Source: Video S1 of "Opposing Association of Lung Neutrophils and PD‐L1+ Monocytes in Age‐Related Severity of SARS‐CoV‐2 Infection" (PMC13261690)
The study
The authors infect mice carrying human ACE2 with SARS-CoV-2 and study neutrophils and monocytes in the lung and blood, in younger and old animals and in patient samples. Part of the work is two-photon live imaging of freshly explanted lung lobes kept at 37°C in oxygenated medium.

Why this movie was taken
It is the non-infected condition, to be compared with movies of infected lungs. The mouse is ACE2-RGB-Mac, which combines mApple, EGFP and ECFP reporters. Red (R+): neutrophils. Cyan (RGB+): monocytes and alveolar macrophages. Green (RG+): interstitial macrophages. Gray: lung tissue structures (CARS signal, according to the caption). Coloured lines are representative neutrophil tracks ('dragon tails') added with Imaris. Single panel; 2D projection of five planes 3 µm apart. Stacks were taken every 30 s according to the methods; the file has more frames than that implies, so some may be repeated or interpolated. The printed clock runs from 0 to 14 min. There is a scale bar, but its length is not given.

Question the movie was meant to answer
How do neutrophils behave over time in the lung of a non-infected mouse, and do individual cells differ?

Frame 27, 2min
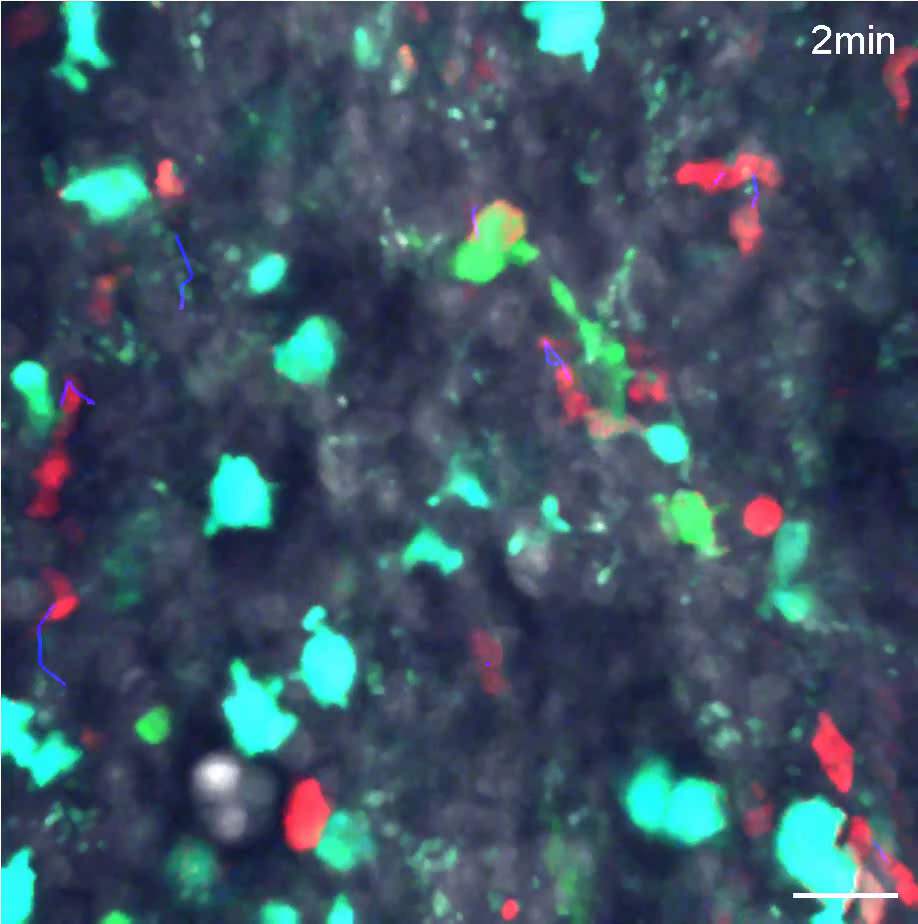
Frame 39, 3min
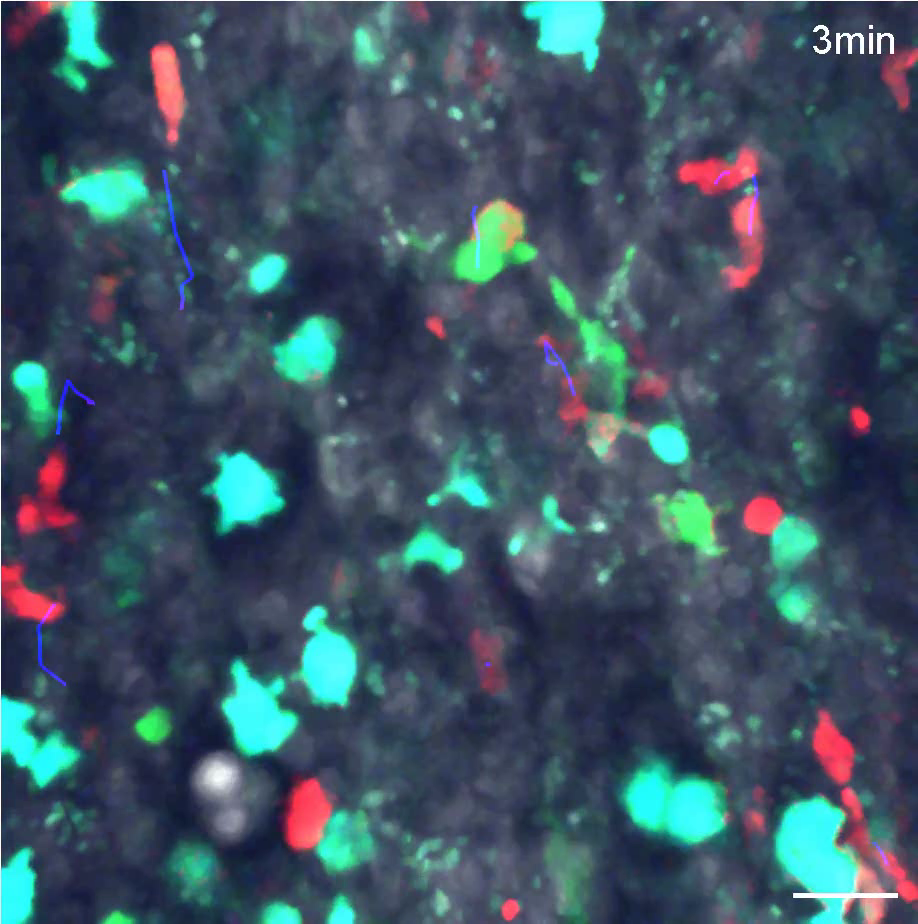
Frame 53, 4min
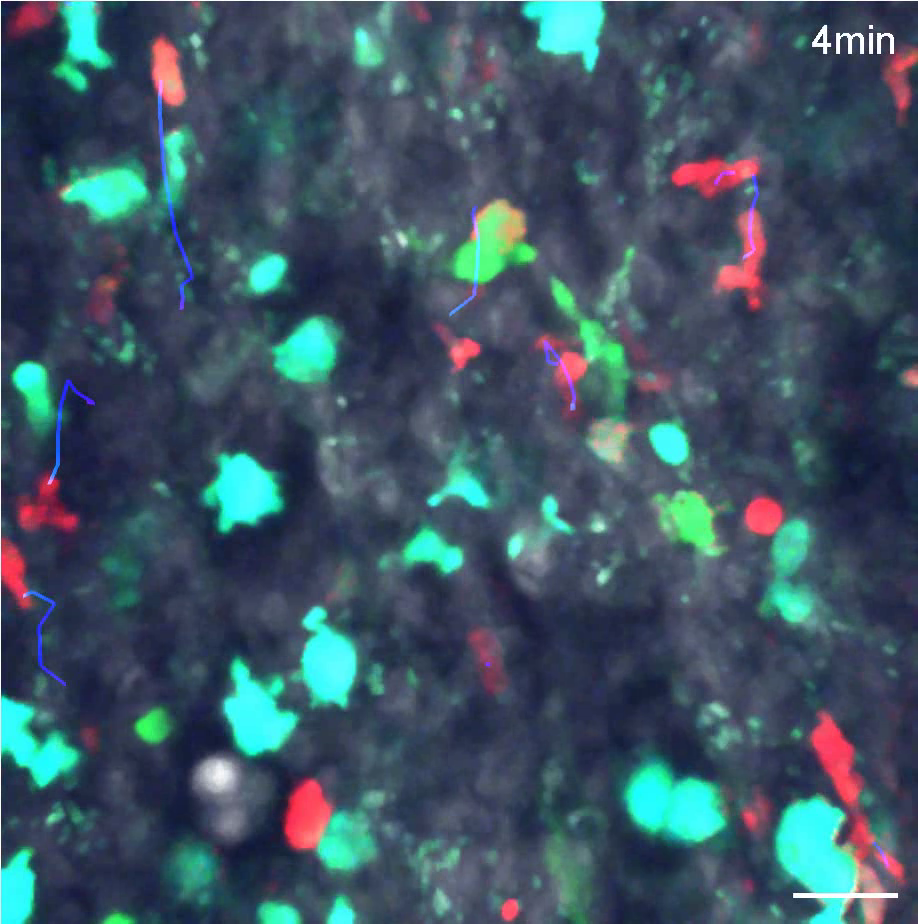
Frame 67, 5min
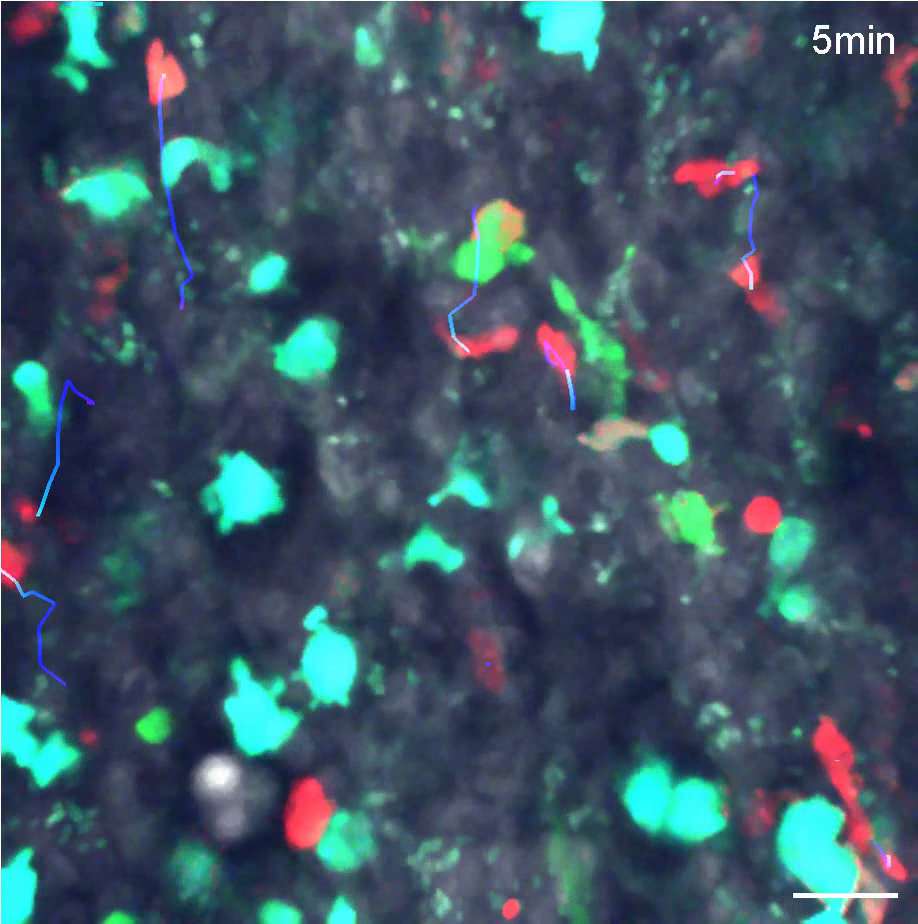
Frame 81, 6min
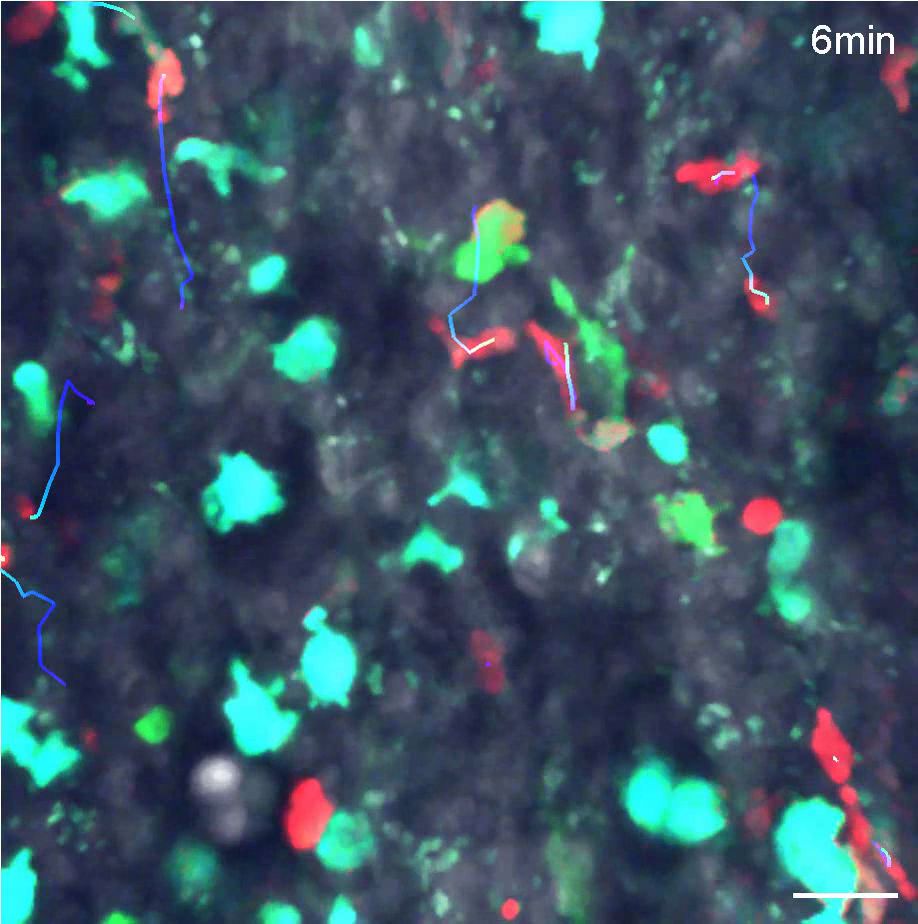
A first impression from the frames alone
Three different myeloid cells emerge at or pass the same spot, in different directions. Frames: an mApple neutrophil emerges beside the stellate cell at about 2 min and goes toward the field edge. A triple-reporter cell becomes visible at nearly the same spot from about frame 48 and leaves sideways. From 12 min a mixed-reporter cell arrives from the field edge, passes this spot and continues on a slant. Their paths coincide there but diverge on either side. Inference: this may be a branching node of a capillary or septal corridor, with the stellate phagocyte at the junction. It extends the notes' two-cell shared-corridor idea to a three-cell node. Projection through depth could produce the same coincidence.

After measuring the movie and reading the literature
Immune cells share a branching lung path
In a freshly removed lung lobe from one uninfected mouse, three immune cells (one neutrophil and two monocyte-like cells) passed within a few micrometres of the same spot in 14 minutes and left in three directions, as if using a branching channel, though no vessel was labelled to prove it.

Untested first: no vessel label and no raw 3D stacks exist here, so depth and compartment cannot be checked.

Lung neutrophils and monocytes mostly sit in the capillary mesh of the alveolar walls. In an explant without perfusion, movement should be crawling (inference). Do three cells meeting beside a stellate phagocyte reveal a branching route?

The events are real: 3 of 3 cells reach the spot, at one site in one movie. There are about 29 independent stacks, with drift below 2.4 px, under half a micrometre. A neutrophil surfaces at about 2 min, travels up at 9 µm per 30 s and stalls. About 1.5 min later a triple-reporter cell surfaces 2.5 µm from the same point, follows the neutrophil's lane for 8-10 µm and turns right. A dimmer mixed-reporter cell enters from the top at 4-5 min, earlier than first reported, overlaps the stalled neutrophil, pauses, reaches the spot at about 12 min and leaves to the lower right. A disc at the spot registers each passage; two empty discs stay flat. A fourth cell, perhaps the third before re-entry, withdraws along the upper arm early on.

The best reading, about 70%, is a shared passage with several exits. The close surfacing points favour it. In a scan of empty positions fewer than 1% had such mixed visits, and the largest cluster lay here, though that test was chosen afterwards. In the anti-Ly6G movie 4 cells pass one disc; in the untreated infected movie none was seen, with a weak test. Intravenous CD45 places about nine in ten such cells in vessels.

Several measurements count against a single node. Local shuffling yields a triple overlap 22% of the time. The third cell runs 5 µm beside the neutrophil's path. The exits part at different points. The neutrophil's drawn approach from below was not seen in the pixels, and the second cell's origin is unknown. No tube is visible. The phagocyte's role rests on one site.

The paper shows this field and its tracks in Fig 3C but reports only neutrophil speed and arrest; Fig S2 gives reporter signatures.

Nearest known: successive neutrophils take different exits at capillary bifurcations in 23 of 32 pairs in liver and lymph node (PMC7220926), and monocytes move back and forth in explanted lung (PMC4521583). What remains is mixed cell types using one lane both ways, from a handful of cells. In the anti-Ly6G movie one of two neutrophil pairs diverged, so no exit rule follows. A vessel dye and the raw stacks would decide it.

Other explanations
1. Projection coincidence of separate depths or compartments: ~25%. For: 12 µm projection, local null 22%, C's 5 µm offset, separate parting points. Against: A and B surfacing 2.5 µm apart, disc scan, S3 lane.
2. Interstitial or alveolar-surface route instead of a vessel: ~30% if the route is shared. For: C gets past the stalled A in projection, hard in a single-file capillary; Rodero 2015 placed slow ECFP+ cells outside but close to vessels. Against: i.v. CD45 fractions; a sheet-like mesh also allows passing.
3. B is a piece of, or was hidden by, the stellate cell: ~15%. For: same colour, touching at frames 41-48, and B's origin unseen. The stellate area is 4486-4838 px before and 4438 at frame 62, but drifts down to 3676 by frame 112. Against: the drop at separation is far smaller than B's 3177 px.
4. Attraction to the stellate cell: ~10%. None of the 3 cells stays with it.
5. Drift, overlay or repeated-frame artefact: <3%. Drift at most 2.35 px against paths of 90 px or more. The tail overlay does err, as noted for A and C.

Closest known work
Nearest, opened: PMC7220926. Consecutive neutrophils at capillary bifurcations in mouse liver and lymph node took different branches in 23 of 32 pairs, where flow is limited or absent. Same: successive leukocytes, one passage, different exits. Differs: infection or injury, other organs, neutrophils only, one direction.
PMC4521583 (opened): explanted steady-state MacBlue x Cx3cr1-gfp lung; motile ECFP+ cells go 'backwards and forwards between the alveoli'; fast ones (10 µm/min) placed in large vessels by dextran. Same preparation and monocyte motion; no mixed neutrophil-monocyte lane in the passages read.
PMC13419584 (opened): neutrophils deform at pulmonary capillary branch points in inflamed lung; no sharing by cell types in the passages read.
PMC4192594 (abstract only): neutrophil crawling in capillaries.
Left as new: mixed cell types and two-way use of one lane in a lung explant, from 3-4 cells here and 4 in S3. Searches for shared tracks and stellate phagocytes at junctions gave no direct match.

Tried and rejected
Whole-field episode maps: edge jitter of static bright cells put 16-28% of visited pixels at three or more episodes in all movies; not used. The later scan excluded such positions but was chosen after seeing the site. Footprint randomisation: 4.9% uniform, 22% local, so overlap alone is no evidence. First drift test of 0 px replaced. Grey channel: no tube. Segmentation merges C with the stellate halo from frame 127, so C was followed by eye and discs. Checks (no output) and 39 (error) failed and were rerun. A's lower approach path, assumed at first from the drawn tail, was rejected.

